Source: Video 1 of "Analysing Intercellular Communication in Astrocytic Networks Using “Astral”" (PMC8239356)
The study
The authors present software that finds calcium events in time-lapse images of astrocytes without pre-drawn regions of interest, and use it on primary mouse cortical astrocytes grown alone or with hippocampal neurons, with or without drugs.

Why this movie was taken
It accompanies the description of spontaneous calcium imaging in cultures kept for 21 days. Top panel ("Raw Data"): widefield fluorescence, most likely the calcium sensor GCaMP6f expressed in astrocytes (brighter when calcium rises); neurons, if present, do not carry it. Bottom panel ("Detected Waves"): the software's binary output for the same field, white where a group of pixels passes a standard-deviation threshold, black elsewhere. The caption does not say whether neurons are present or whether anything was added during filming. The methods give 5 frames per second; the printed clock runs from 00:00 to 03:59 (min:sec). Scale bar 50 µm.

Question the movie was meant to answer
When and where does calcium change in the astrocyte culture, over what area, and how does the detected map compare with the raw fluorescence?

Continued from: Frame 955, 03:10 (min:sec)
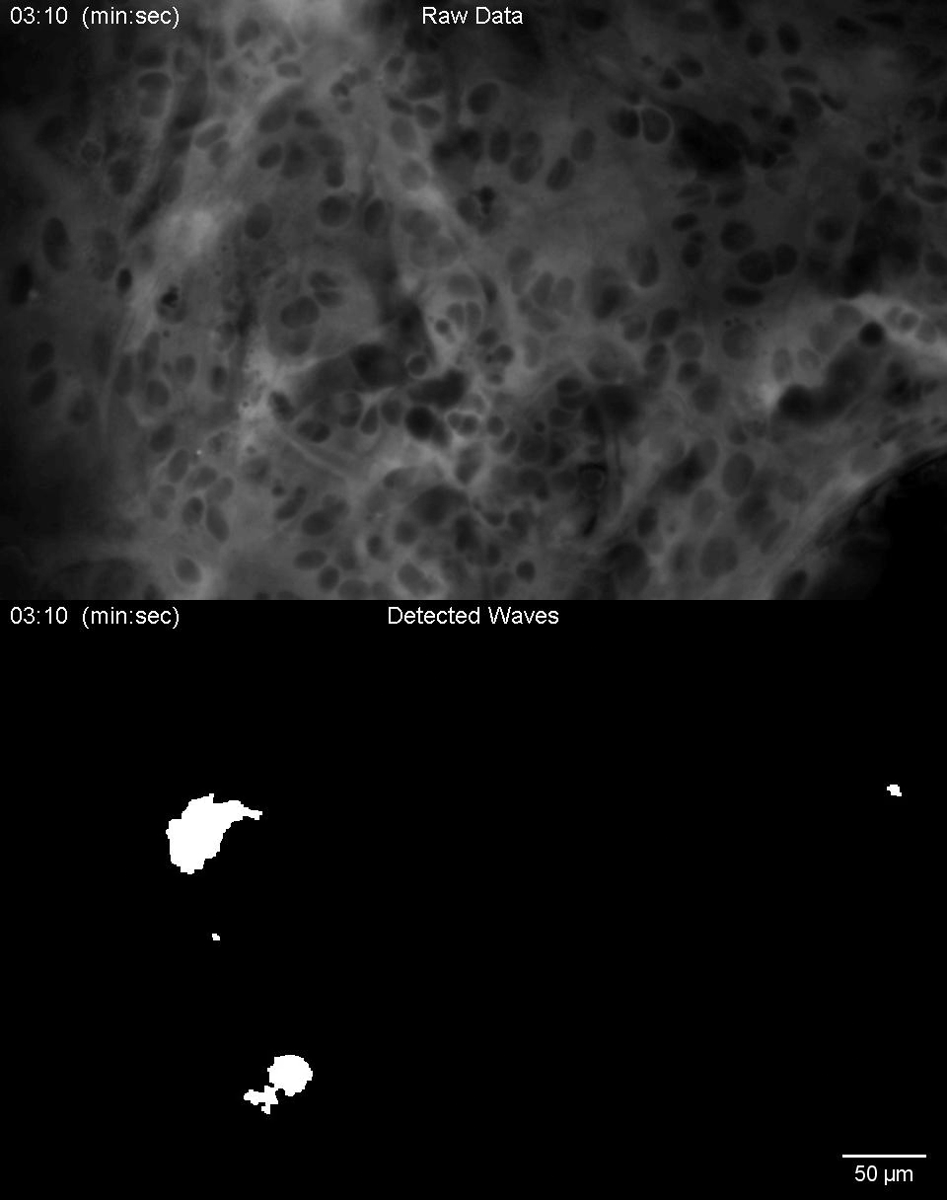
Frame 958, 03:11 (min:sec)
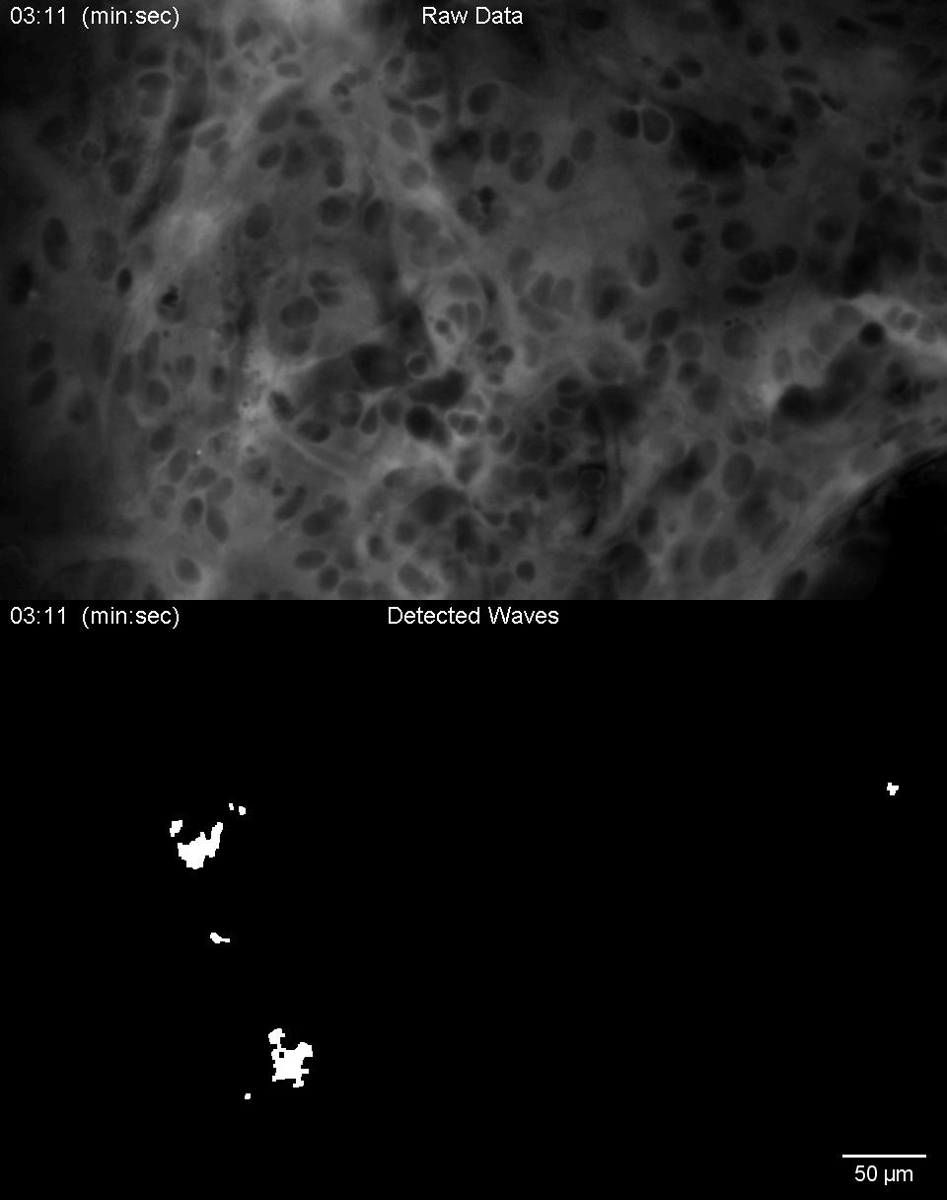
The calcium rise inward of the left-margin process is already being cleared. Its signal peaked at about 189 s and has lost roughly half of its rise by now, and within the last second its detected area breaks up from about 55 µm to a main fragment about 30 µm across, at the end nearer the lower edge. The streak that activated with it fades in parallel. SERCA and membrane pumps have probably overtaken store release at both places, although the cytoplasm still glows above its resting level.

The lower-left patch, raised by about a third, passes its peak at about the same time. It keeps its core but loses its tail toward the lower edge and gains a lobe reaching about 15 µm the opposite way. That could be calcium creeping through thin processes, but threshold fluctuation near the peak is equally plausible.

Only a speck about 10 µm long persists between the two sites, which lie roughly 120 µm apart, and no active bridge forms. They look like separate local events, with no relay into neighbours visible.

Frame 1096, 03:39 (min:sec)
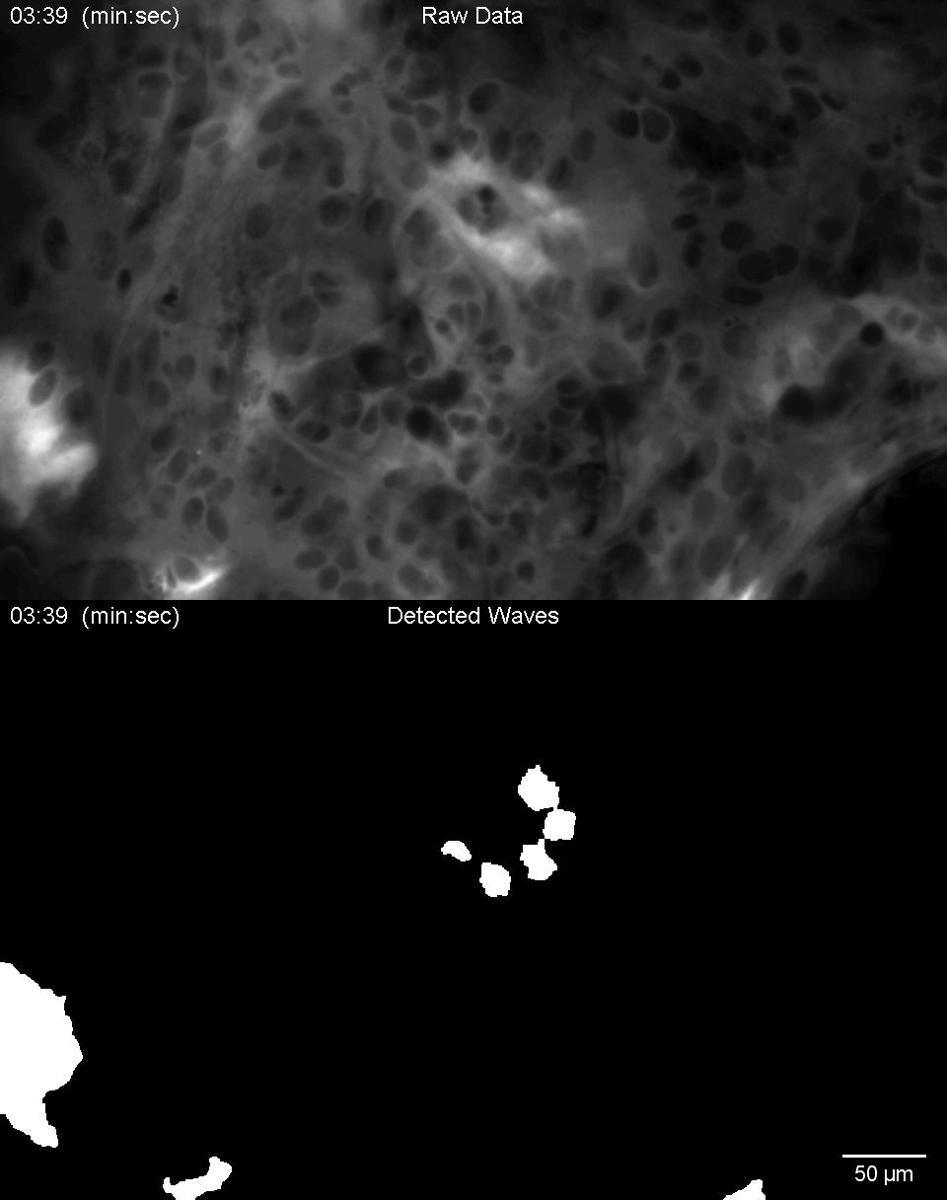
The astrocyte sheet clears the left-side events, then ends the interval with calcium raised at several separate sites. In part of the territory that held the largest event, a spot at 192 s spreads within 2–3 s along several thin processes, revealing a branched cell some 70 µm across, entirely unmarked; one end glows again at 205–209 s. By 196 s, cytoplasm along the border of the dark, probably cell-free area flares intensely across about 75 µm, then fades over roughly 10 s, and a lower-edge site about 70 µm wide is active at 197–198 s.

The clearest sequence comes from the inner end of the pulsing band, raised on and off since 158 s. Cytoplasm ringing dark nuclei beside it fills at 207 s, partly clears, then fills more strongly by 215 s. Now the lower strip dims while the opposite side brightens outward, its detected edge advancing about 4 µm/s. This suggests repeated IP3-driven release followed by slow spread within the cell or into a neighbour. The detector marks only separate patches of the ring.

Within the last 2 s, cells at the left margin flare across at least 50 by 100 µm, with smaller flares at two lower-edge sites. The nearer could share a trigger with the margin; the farther, over 300 µm away, probably fired independently.

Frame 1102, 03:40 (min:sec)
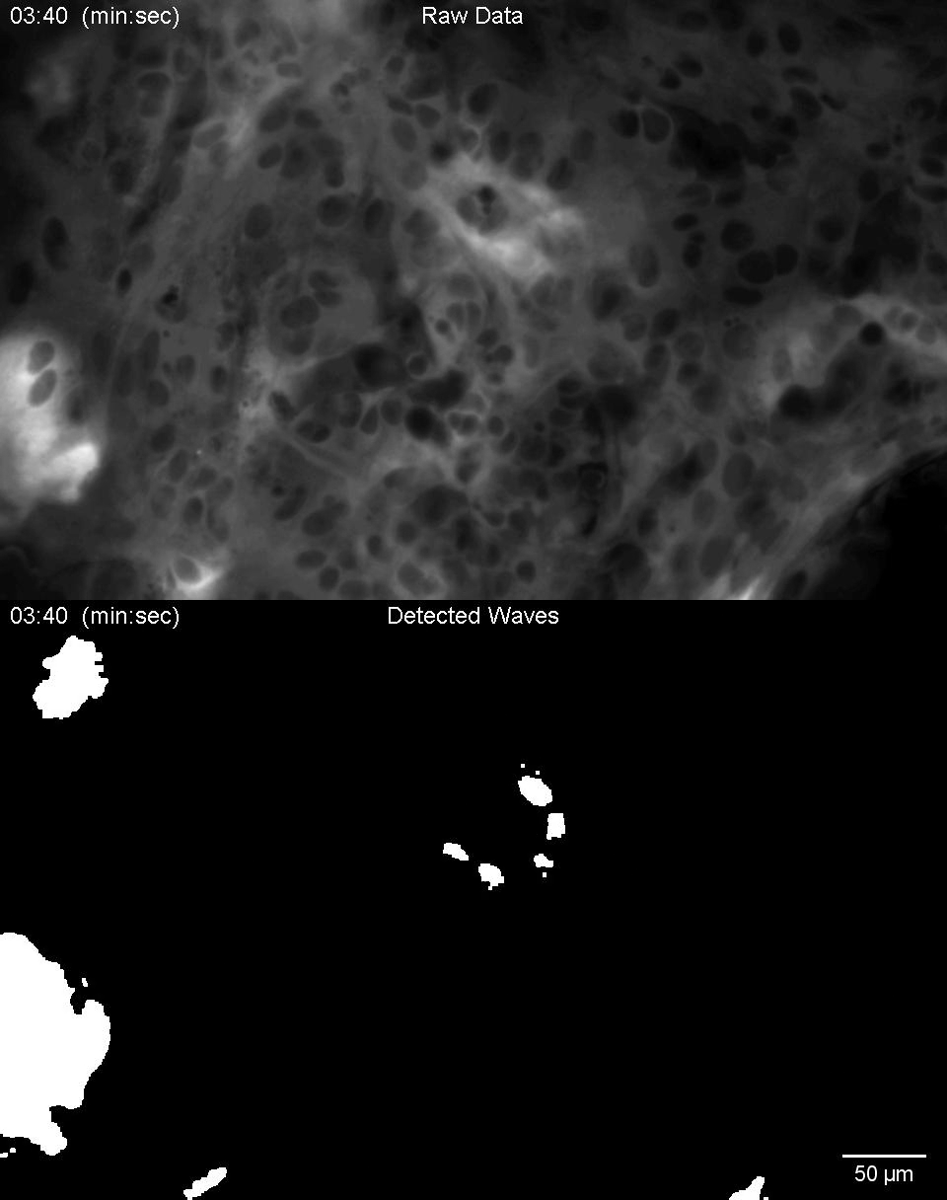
The left-margin calcium rise is still recruiting cytoplasm, while other sites level off or recover. In about 1.2 s the active area grows some 20–25 µm both inward and toward the upper edge. Bright cytoplasm now surrounds two dark nuclei that lay at its rim, so scattered light alone cannot explain the spread. The edge moves at about 20 µm/s on average, and slows as it goes. In cultured astrocytes, waves near their origin travel at about 23 µm/s and depend on gap junctions (PMC5640625), so relay between coupled cells is plausible here, as is IP3-receptor release within one cell. The earlier core already looks slightly dimmer, possibly early clearance.

A separate patch, about 45–50 µm wide, activates near the upper-left corner, where the dim cytoplasm roughly triples in brightness. A gap of about 130 µm stays inactive, so direct spread is unlikely; a shared trigger, released ATP or independent firing could explain it.

The nearer lower-edge flare dims, but the cytoplasm around the central nuclei hardly changes as its detected patches shrink, suggesting a plateau there rather than clearance.

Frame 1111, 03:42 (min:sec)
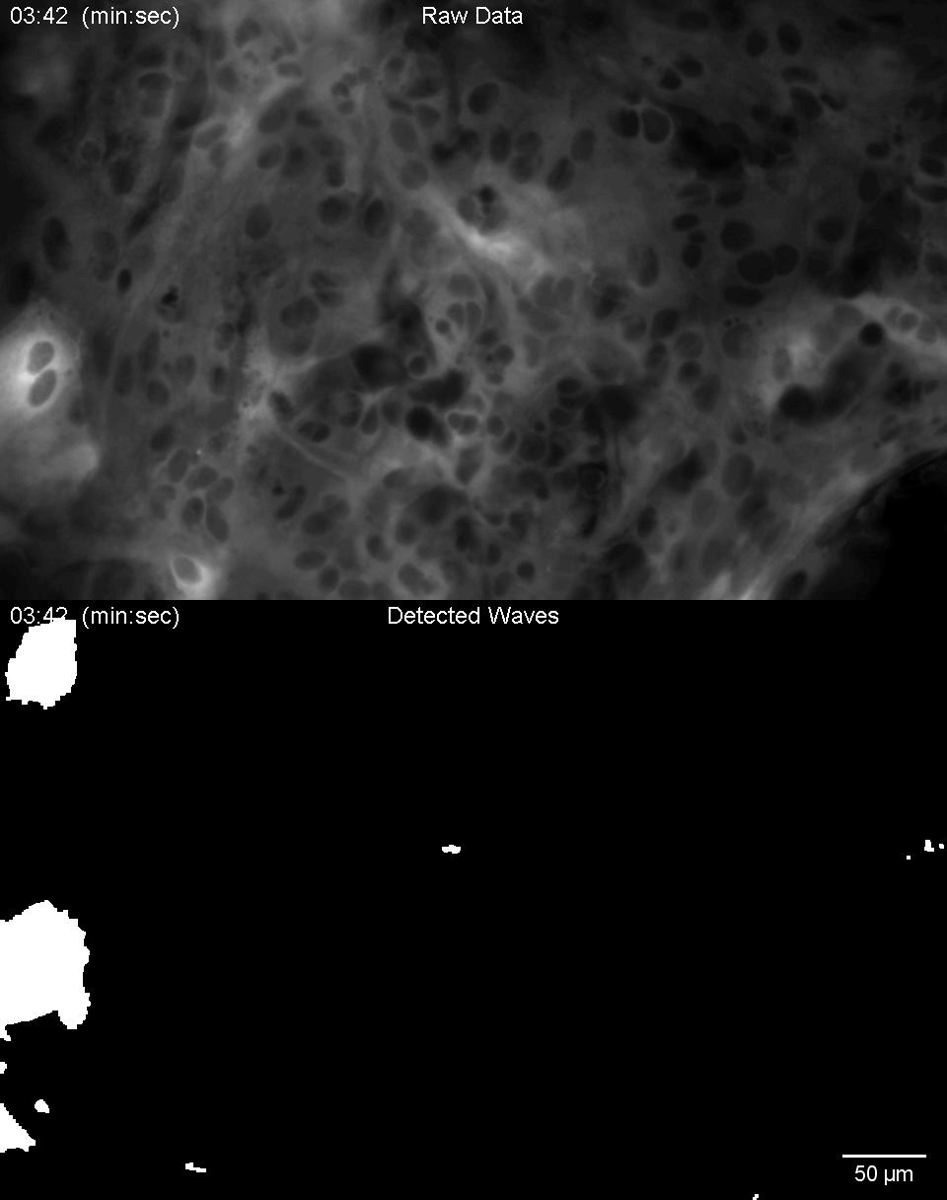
The left-margin cells now recover where calcium rose first, while cytoplasm toward the upper edge is still activating. In under 2 s the bright core dims sharply, but cytoplasm around the two nuclei stays bright and the detected front advances another 20 µm, mostly in the first second. This fits a wave slowing as it spreads, with SERCA and membrane pumps clearing calcium behind it. Clearance is unusually fast, as in the earlier left-margin flare.

The upper-left patch also behaves as a small travelling wave: its leading edge moves about 15 µm toward the margin, roughly 10 µm/s, while its opposite side retreats. About 115 µm of inactive cytoplasm still separates the two sites, so no direct link appears.

Around the central nuclei, the outer side fades while the lower strip stays bright, so the plateau I suggested is ending there. Both lower-edge flares dim. Flecks at the right margin, with little raw change, may be noise.

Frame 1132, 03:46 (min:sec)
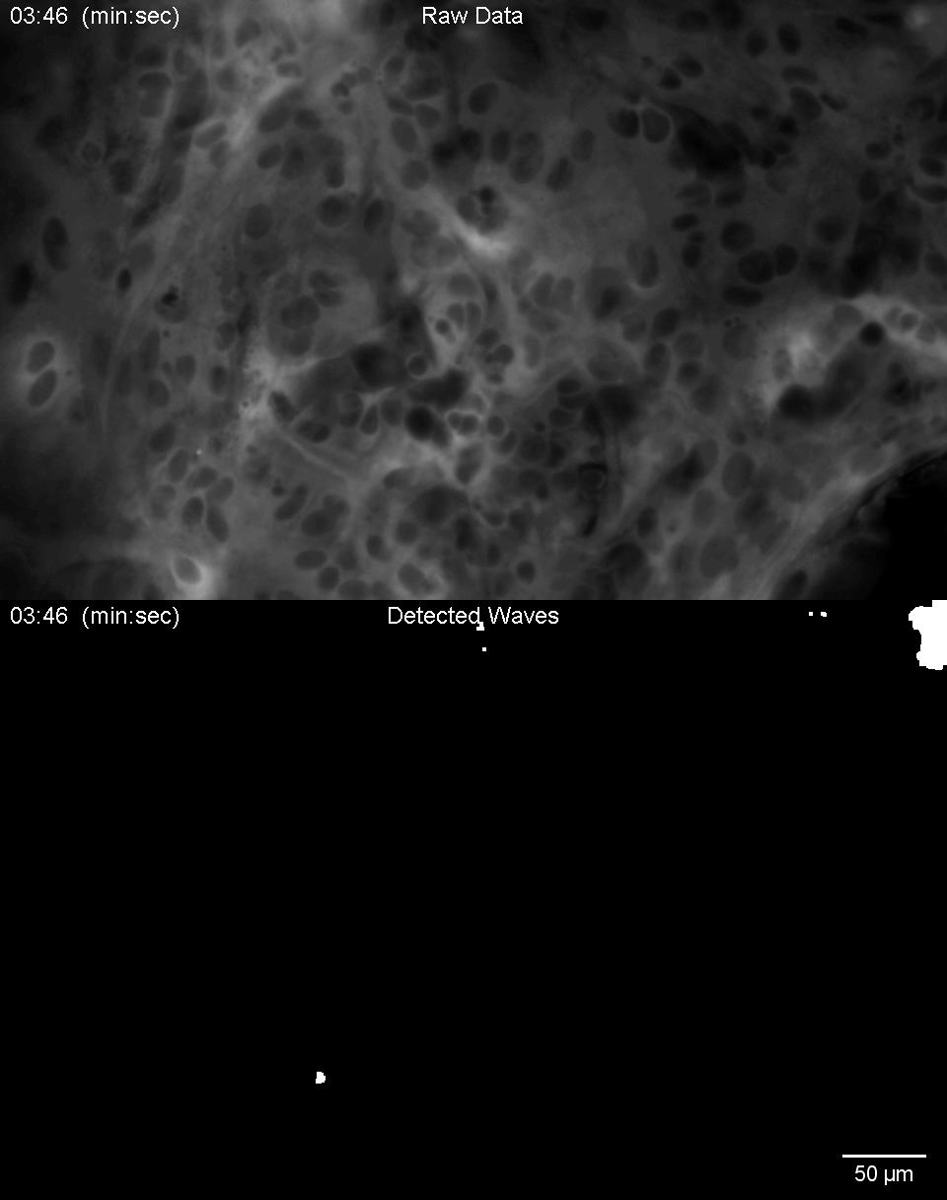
The left-margin cells now clear their calcium, and the wave stops rather than recruiting beyond the two nuclei. Its front gains no visible ground as the active area contracts from the margin inward, to about 50 µm around those nuclei by 224 s and nothing detected by 225 s. Cytoplasm that activated first therefore recovers first here, consistent with SERCA and membrane pumps following a wave that probably ran out of IP3 or met poorly coupled neighbours. A faint glow still rings the nuclei, so recovery is incomplete despite the blank map.

The upper-left patch breaks within about 0.6 s into pieces toward the margin and upper edge, then disappears. This fits outward travel, though the raw signal is weak.

Within the last second, cytoplasm in the upper-right corner activates across at least 25 by 40 µm, cut off by the field edge. It lies over 500 µm from the left-margin cells, so independent firing or input from outside the field is likelier than relay. The strip beside the central nuclei stays bright, unmarked.

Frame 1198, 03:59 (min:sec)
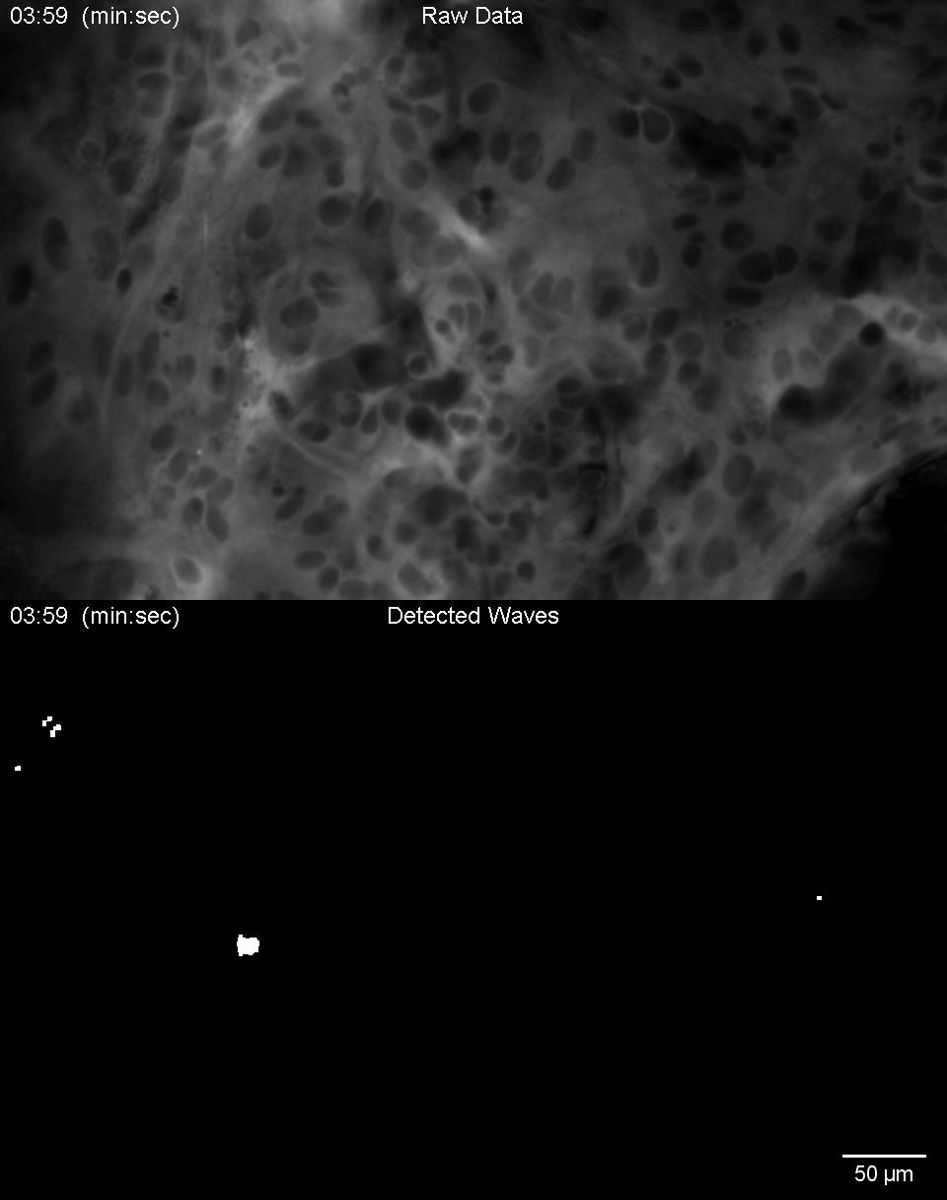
The astrocyte sheet ends the recording as it began, with local signals and no wave across the field. Astrocyte cytoplasm in the upper-left part of the sheet activates at 227–230 s across some 40–65 µm. By 233–234 s a second, stronger rise, with about 60 by 55 µm marked, peaks some 43 µm further inward, roughly 9 µm/s, and the cytoplasm between them brightens last. Detection ends by 237 s, while a fading glow persists. This fits a short wave relayed by IP3 through gap junctions or by ATP, though two partly independent foci are possible because the inner one was weakly raised beforehand.

The upper-right cytoplasm extends its active area about 15 µm inward by 228 s, then goes undetected. A patch about 45 µm wide appears some 60 µm further inward at 235 s, brightening by more than half. Slow relay is possible, but the silent gap leaves it unproven.

The left-margin nuclei have lost their surrounding glow, consistent with calcium clearance. The strip beside the central nuclei dims until about 234 s, then brightens again to the end without being marked, perhaps the band's next pulse. A new 13 µm spot on a bright process left of centre probably marks fresh local release.

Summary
Cultured astrocytes signal through transient cytoplasmic calcium rises, reported here probably by GCaMP6f. From other work, IP3 receptors release stored calcium, pumps clear it, and gap junctions or released ATP can carry the signal to neighbours. This movie shows the calcium changes, not those molecules.

Activity began as scattered local signals (0–44 s), including one site above the centre that rose twice. A central cluster then flared (45–55 s), spreading over some 40 µm. Abrupt flares followed at the left margin (61–63 s) and around an already active process (80–84 s). The largest event began at about 123 s in a branched core and spread through processes and apparently around neighbouring nuclei. Its core was recovering by 129 s while outlying parts still activated; its detection ended by about 141 s.

Later, lower-edge cells fired repeatedly (139–157 s), a band pulsed from 157 s with a flare at the upper edge, a patch in the lower middle flared (171 s), and left-margin cells carried a short wave (about 218–225 s). No wave crossed the sheet.

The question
The movie answers this partly. It shows clearly when and where prominent calcium rises occur: most are isolated, from spots under 20 µm to patches tens of micrometres across, while the largest detected area reached about 13,900 µm², some 165 µm across (128 s).

The detected map agrees with the raw signal on the location of most large flares but not on their extent or duration. Detection follows how far each place rises above its own average, measured against its own variability, and does not favour rising calcium. Strongly or repeatedly active places are therefore under-marked: the pulsing band, and the flare at 40 s and branched cell at 192–196 s within the largest event's territory. Some dimmer, normally steady areas are kept. Detected area is therefore not calcium level or cell number. Cell borders, baselines and drug or neuron effects remain unresolved.

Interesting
1. The periphery activates while the core recovers (128–134 s). The delayed strand and left-side spread, slowing to about 8 µm/s, could be relay between coupled astrocytes or release along one cell's branches. In other cultures gap-junction waves ran at about 23 µm/s and ATP-carried ones at 9 µm/s (PMC5640625). The delay is clear; the route is not. Sparse membrane labelling would show cell borders; gap-junction blockers, and separately apyrase to degrade ATP, would test the two relay routes.

2. Small signals precede broader rises at the same place. A process was active about 3 s before the patch around it flared (80–84 s), and spots at 83 and 111 s lay where the band later activated (157 s). Local activity may prime store release. I am moderately sure of the order, unsure of cause. Local calcium or IP3 uncaging, with store depletion or calcium-free medium, could test it.

3. Some sites fire repeatedly. The band peaked at about 161, 167, 172, 178 and 182 s, every 5–6 s, then more weakly and irregularly; the largest event's territory was active at 40, 124 and 194 s. The short rhythm may reflect cycles of IP3-receptor release and store refilling, or input returning from neighbours. Five peaks in one place suggest a rhythm but do not explain it; longer recordings and paired IP3 uncaging would measure the refractory time.

